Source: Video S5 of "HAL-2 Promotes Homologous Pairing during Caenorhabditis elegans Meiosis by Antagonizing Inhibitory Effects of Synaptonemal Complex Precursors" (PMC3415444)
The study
The authors ask how HAL-2, a germ cell protein, takes part in coordinating homologous chromosome pairing with assembly of the synaptonemal complex in C. elegans meiosis. They compare hal-2 mutants with double mutants that also lack a SYP protein, a component of the central region of the complex.

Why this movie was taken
It is one of three live films of the same marker; the other two show wild-type and hal-2 single-mutant worms. This one shows transition zone nuclei (the region where germ cells enter meiotic prophase) in germ lines dissected from hal-2; syp-2 double-mutant worms kept at 25°C for 20 h from the L4 stage. Pink: ZYG-12::GFP, an outer nuclear envelope protein belonging to a complex that connects chromosomes to cytoplasmic microtubules. Blue: DNA (Hoechst 33342). Single panel; each frame is a maximum intensity projection of 3 optical sections 1.95 µm apart, taken every 15 s for 5 min (21 frames). Scale bar 4 µm.

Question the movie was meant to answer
How is ZYG-12::GFP distributed at the nuclear envelope in hal-2; syp-2 nuclei, and does that distribution change over time?

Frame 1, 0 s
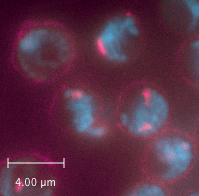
These are germ cell nuclei entering meiotic prophase, where each chromosome must find its homologue before the synaptonemal complex locks the pair together. In wild-type worms, one end of each chromosome carries a pairing center that attaches through the inner-membrane protein SUN-1 to ZYG-12 in the outer membrane. ZYG-12 recruits dynein, so microtubule forces in the cytoplasm can move chromosome ends inside an intact nucleus. Engaged attachments gather ZYG-12 into patches, and the chromosomes cluster to one side.

These worms lack HAL-2 and also SYP-2, so they cannot build the complex's central region. The movie therefore asks whether ZYG-12 can concentrate and move without HAL-2 when that assembly is removed.

At the start, several nuclei already have this machinery assembled. ZYG-12 forms one or two bright patches against the DNA, with only a faint rim elsewhere, and the chromatin is pulled into an off-center mass or crescent, the arrangement typical of the transition zone. Patches that seem to lie over the DNA are probably on the envelope above or below it, flattened by the projection. One neighbor instead has a diffuse ZYG-12 rim and chromatin around a dark center, probably the nucleolus; it may not have entered this stage. Whether the patches move cannot be judged yet.

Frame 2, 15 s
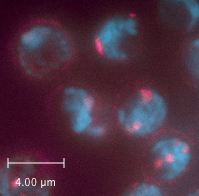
The ZYG-12 patches are mobile in these double mutants, so chromosome attachments are probably being pulled along the envelope by dynein on cytoplasmic microtubules. In the nucleus with a bent chromatin mass, the bright patch at one end is gone and one now sits about 1 µm away along the chromatin's flank. If it is the same patch, it moved much farther than the slight shared drift of the nuclei. Next to it, one patch slid roughly half a micrometer around the nucleus while its partner stayed in place and changed from elongated to compact, so patches within one nucleus move independently. The crescent nucleus keeps its large patch against the same chromatin face.

The lowest of these nuclei now shows three or four patches instead of two faint ones. Its chromatin also looks sharper, so a focus change may have revealed them, rather than new assembly or splitting. The nucleus with a diffuse rim has no compact patch yet, only a faint ZYG-12 haze over its densest chromatin.

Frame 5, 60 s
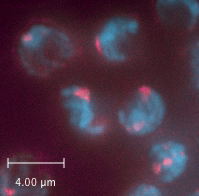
ZYG-12 patches keep sliding along the envelope, and they reverse direction, as expected if dynein pulls attached chromosome ends along microtubules of differing orientation. In the bent-chromatin nucleus, the patch jumped about 1 µm outward by 30 s with a chromatin bulge reaching toward it. It held roughly there at 45 s, then swung back more than 1 µm by 60 s and spread over the upper chromatin as the bulge shrank. That joint movement suggests the patch is still coupled to chromosomes, though rotation of the nucleus could contribute. The crescent's patch slid about half a micrometer along its face and returned, while its small second patch at the crescent tip disappeared, by leaving focus or dispersing.

In the diffuse-rim nucleus, a compact patch stands over the densest chromatin by 30 s, where there had been only haze, and it slides roughly 0.6 µm to the outer side of that chromatin by 60 s. Focus or fresh gathering could explain its appearance, but the movement suggests this nucleus is already in, or entering, the transition zone. The lowest nucleus's two main patches barely shift, so mobility differs between nuclei.

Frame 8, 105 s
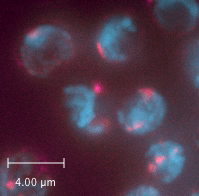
ZYG-12 patches move in bursts separated by pauses, which suggests that dynein pulling on chromosome attachments is intermittent or opposed. In the bent-chromatin nucleus, the patch stays spread over the upper chromatin through 75 s and contracts by 90 s. It then shifts about 0.8 µm outward by 105 s, far more than the nucleus drifts, and becomes a compact, bright spot just outside the chromatin. This second outward excursion supports back-and-forth movement. The chromatin's shoulder borders the patch but no long bulge follows, so coupling is less evident than before; the compact shape could be attachments gathering, or the patch seen edge-on as it rounds the nucleus.

A nucleus near the scale bar shows a similar rhythm: its patch moves about half a micrometer by 75 s, then slows. The crescent's patch creeps along its usual face. In the lowest nucleus, both patches of the main pair shift 0.3 to 0.4 µm relative to the chromatin, and the inner one elongates at 75 s before becoming compact again, so this pair is mobile too, only over shorter distances. ZYG-12 thus remains concentrated while it moves, without HAL-2 or SYP-2.

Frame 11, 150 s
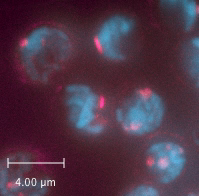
The ZYG-12 patches behave like sheet-like plaques that slide as units over the curved envelope. In the bent-chromatin nucleus, the patch moves nearly 1 µm inward by 120 s and looks broad over the chromatin through 135 s. It then travels about 1.5 µm to the flank by 150 s, where it is a thin, bright bar. One plaque seen face-on and then edge-on explains this best, so the contraction at 90 to 105 s was probably a change of view, not attachments gathering. The chromatin looks much as it did at 105 s, yet the patch lies about 1 µm farther along it, so rotation of the nucleus alone is unlikely to explain the shift. A second, weaker ZYG-12 site grows beside the tip of this nucleus's chromatin arm, clearest at 135 s, by gathering or by coming into focus.

The diffuse-rim nucleus holds its patch nearly still until 135 s. The patch then moves roughly 0.6 to 0.9 µm to the nuclear edge, with dense chromatin still beside it, so this nucleus too probably has force-bearing attachments; a small, faint second spot lies farther inward at 120 and 150 s. In the lowest nucleus, the main pair reorients by 120 s, as its outer patch slides about half a micrometer, and then pauses.

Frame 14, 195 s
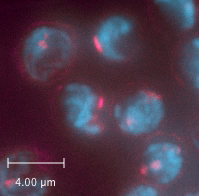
ZYG-12 patches still make local excursions while the chromatin keeps its overall shape, as expected if microtubule forces pull on individual attachment sites rather than turning whole nuclei. In the lowest nucleus, the main pair stays 0.7 to 1 µm apart. By 195 s both members have shifted the same way, but the outer one goes farther, over half a micrometer, and lies clear of the chromatin margin. No visible DNA bulge follows, so any link to chromosomes there is unseen or slack.

The two-patch nucleus's upper patch spreads and dims, then becomes a thin arc along the edge by 195 s, fitting a plaque sliding over a curved surface. The bent-chromatin nucleus's bar slides back and forth by about 0.6 µm along the flank, fading on the way, and is bright again near its former site at 195 s; the fading is probably tilt or focus.

In the diffuse-rim nucleus, the edge patch is gone at 165 s and one of similar strength lies about 1.2 µm inward, at the inner side of the dense chromatin, where it lingers. The small second spot is still visible as a separate neighbor, so it did not simply brighten into the new patch. The main patch therefore probably crossed the chromatin in 15 s, about 80 nm/s, a speed reached by SUN-1 patches in wild-type worms [PMC2991264]. The crescent's patch hardly moves.

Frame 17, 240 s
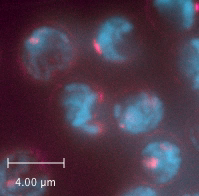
ZYG-12 patches can come together as well as wander, so attachment sites probably still meet without HAL-2 or SYP-2. In the lowest nucleus, the outer patch had stayed nearly 1 µm from its partner. It turns back by 210 s, halving that distance, touches the partner by 225 s and forms one broad mass with it by 240 s. Dynein may have brought the two attachments together, but they could merely overlap in projection, and ZYG-12 cannot show whether homologous chromosomes met.

In the bent-chromatin nucleus, ZYG-12 is weak at the chromatin arm at 195 and 210 s, then brightens as a cap on its tip, strongest at 225 s, while the flank bar dims. The cap suggests a chromosome attachment there; its brightening could reflect gathering or focus. Both patches of the two-patch nucleus have faded by 240 s, probably by changing tilt or depth.

The diffuse-rim nucleus's patch glides about 0.6 µm back toward the edge in successive small steps, moving away from its small neighbor. This outward return at a slower pace shows that one patch can both jump and creep. The crescent's patch stays put.

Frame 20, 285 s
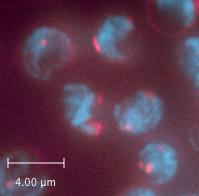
ZYG-12 patches meet and part again, so contacts between attachment sites appear reversible here. In the lowest nucleus, the broad mass is still two-lobed at 255 s, looks like one compact patch at 270 s, and by 285 s is a large patch with a smaller one about 0.6 µm away. The two may have touched for under a minute or only overlapped in projection. Such transient coalescence is known for SUN-1 patches in wild-type worms [PMC2991264].

In the two-patch nucleus, the lower haze slides about 0.7 µm toward the small spot at the nuclear margin and becomes continuous with it, while the upper patch returns to the edge as an arc. Its earlier fading was therefore probably a change in tilt or depth, not disassembly. In the bent-chromatin nucleus, the cap stays on the chromatin arm's tip, supporting attachment there, while the flank patch stretches toward the upper shoulder at 255 s and is compact and back on the flank, about 0.7 µm away, at 270 s.

In the diffuse-rim nucleus, the main patch lingers near the edge until 270 s, then appears about 0.7 µm inward. The small second spot seen at 255 s lies near its former place, so the main patch probably made another inward excursion past a steadier neighbor. The crescent's main patch holds. Faint signal at its tip suggests that the earlier loss there was a focus effect.

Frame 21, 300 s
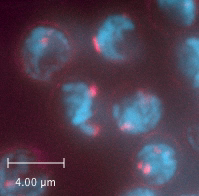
ZYG-12 stays concentrated and mobile to the end of the film. In the bent-chromatin nucleus, the flank patch moves about 0.8 µm in 15 s, mostly beyond nuclear drift, and ends as a bright, compact spot against the upper chromatin shoulder. The cap on the chromatin arm barely moves, so these two sites are probably pulled separately by dynein. The chromatin hardly changes shape, so the moving patch's link to a chromosome remains unproven, and its brightening could be gathering or better focus.

In the two-patch nucleus, the upper arc broadens into a faint haze over the chromatin, as a plaque tilting face-on would. The lowest nucleus's pair stays separate but close, and the crescent's patch holds. In the diffuse-rim nucleus, the main patch lies inward again, with its small neighbor still beside it.

Over five minutes, then, these nuclei keep ZYG-12 patches that wander, pause and sometimes meet, so neither HAL-2 nor SYP-2 is strictly required for patches or motion. In the companion film of hal-2 single mutants, ZYG-12 stays as an even rim without such patches, so removing SYP-2 appears to restore them. This suggests that SYP-2, or central-region assembly that depends on it, interferes with patch formation when HAL-2 is missing. Correct pairing was not tested here.

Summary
Early meiotic chromosomes attach to the cytoskeleton through the intact nuclear envelope: pairing centers connect to SUN-1 inside, and ZYG-12 outside recruits dynein. In other work, engaged attachments gather ZYG-12 into patches that microtubule forces move. In these HAL-2- and SYP-2-deficient nuclei, patches were already present at 0 s, mostly beside clustered chromatin. They moved in bursts and pauses. In the bent-chromatin nucleus, a patch swung back and forth by about 1 µm through 105 s, reached the flank as an edge-on bar at 150 s, and lay against the upper chromatin shoulder at 300 s, while a second site became a cap on the chromatin arm. In the lowest nucleus, two patches lying 0.7 to 1 µm apart touched or overlapped at 225 to 270 s, and were distinct again by 285 s. The crescent nucleus kept its main patch on one chromatin face throughout. Chromatin mostly held its shape while patches moved, so whole-nucleus rotation does not explain the motion. Dynein is the probable motor, since its depletion leaves attached chromosome ends static in other work [PMC6823321], but it was not visualized.

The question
ZYG-12::GFP is concentrated in one to several patches, with a faint rim elsewhere, and this pattern persists for five minutes. Patch positions change: the bent-chromatin nucleus (60, 150, 300 s) and lowest nucleus (150, 240, 300 s) show this best, while the crescent's patch shifts by about half a micrometer in the first minute and little afterward. The largest steps, 1 to 1.5 µm in 15 s, correspond to about 70 to 100 nm/s, near the upper end of the range reported for SUN-1 patches in syp-2 single mutants [PMC2991264]. The movie answers clearly that patches exist and can move without HAL-2 and SYP-2. It answers only partly how they move, because three widely spaced optical sections and 15 s intervals confound brightness, shape, merging and disappearance with tilt or depth. In the companion films, wild-type nuclei have moving patches and hal-2 single mutants show only an even rim. Losing SYP-2 therefore appears to restore patches and motion to hal-2 nuclei, though each film shows only a few nuclei.

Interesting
1. Mobility differs between neighbors: the crescent's patch stays near one place while the bent-chromatin nucleus's roams. Local microtubule forces, the number of attachments or meiotic stage could differ. The contrast is clear in these few nuclei, but its cause is unknown. Faster volumetric imaging with labelled microtubules and dynein depletion would test this.

2. The diffuse-rim nucleus has a moving patch although much of its chromatin remains spread around a dark center (30–300 s). The patch makes inward excursions of about 1 µm past a small, steadier second spot (165, 285 s). Patch formation may precede chromatin clustering, or not suffice for it. I am confident of the patch, less so of the stage. Following such nuclei for longer with a staging marker would help.

3. ZYG-12 caps a chromatin arm's tip (225–300 s) while another patch in that nucleus sits slightly off the chromatin (150 s). The cap may mark a chromosome end under tension, the other a thin or slack link, or none. This is speculative; pairing-center protein labels and severing the arm by laser would test attachment and tension.

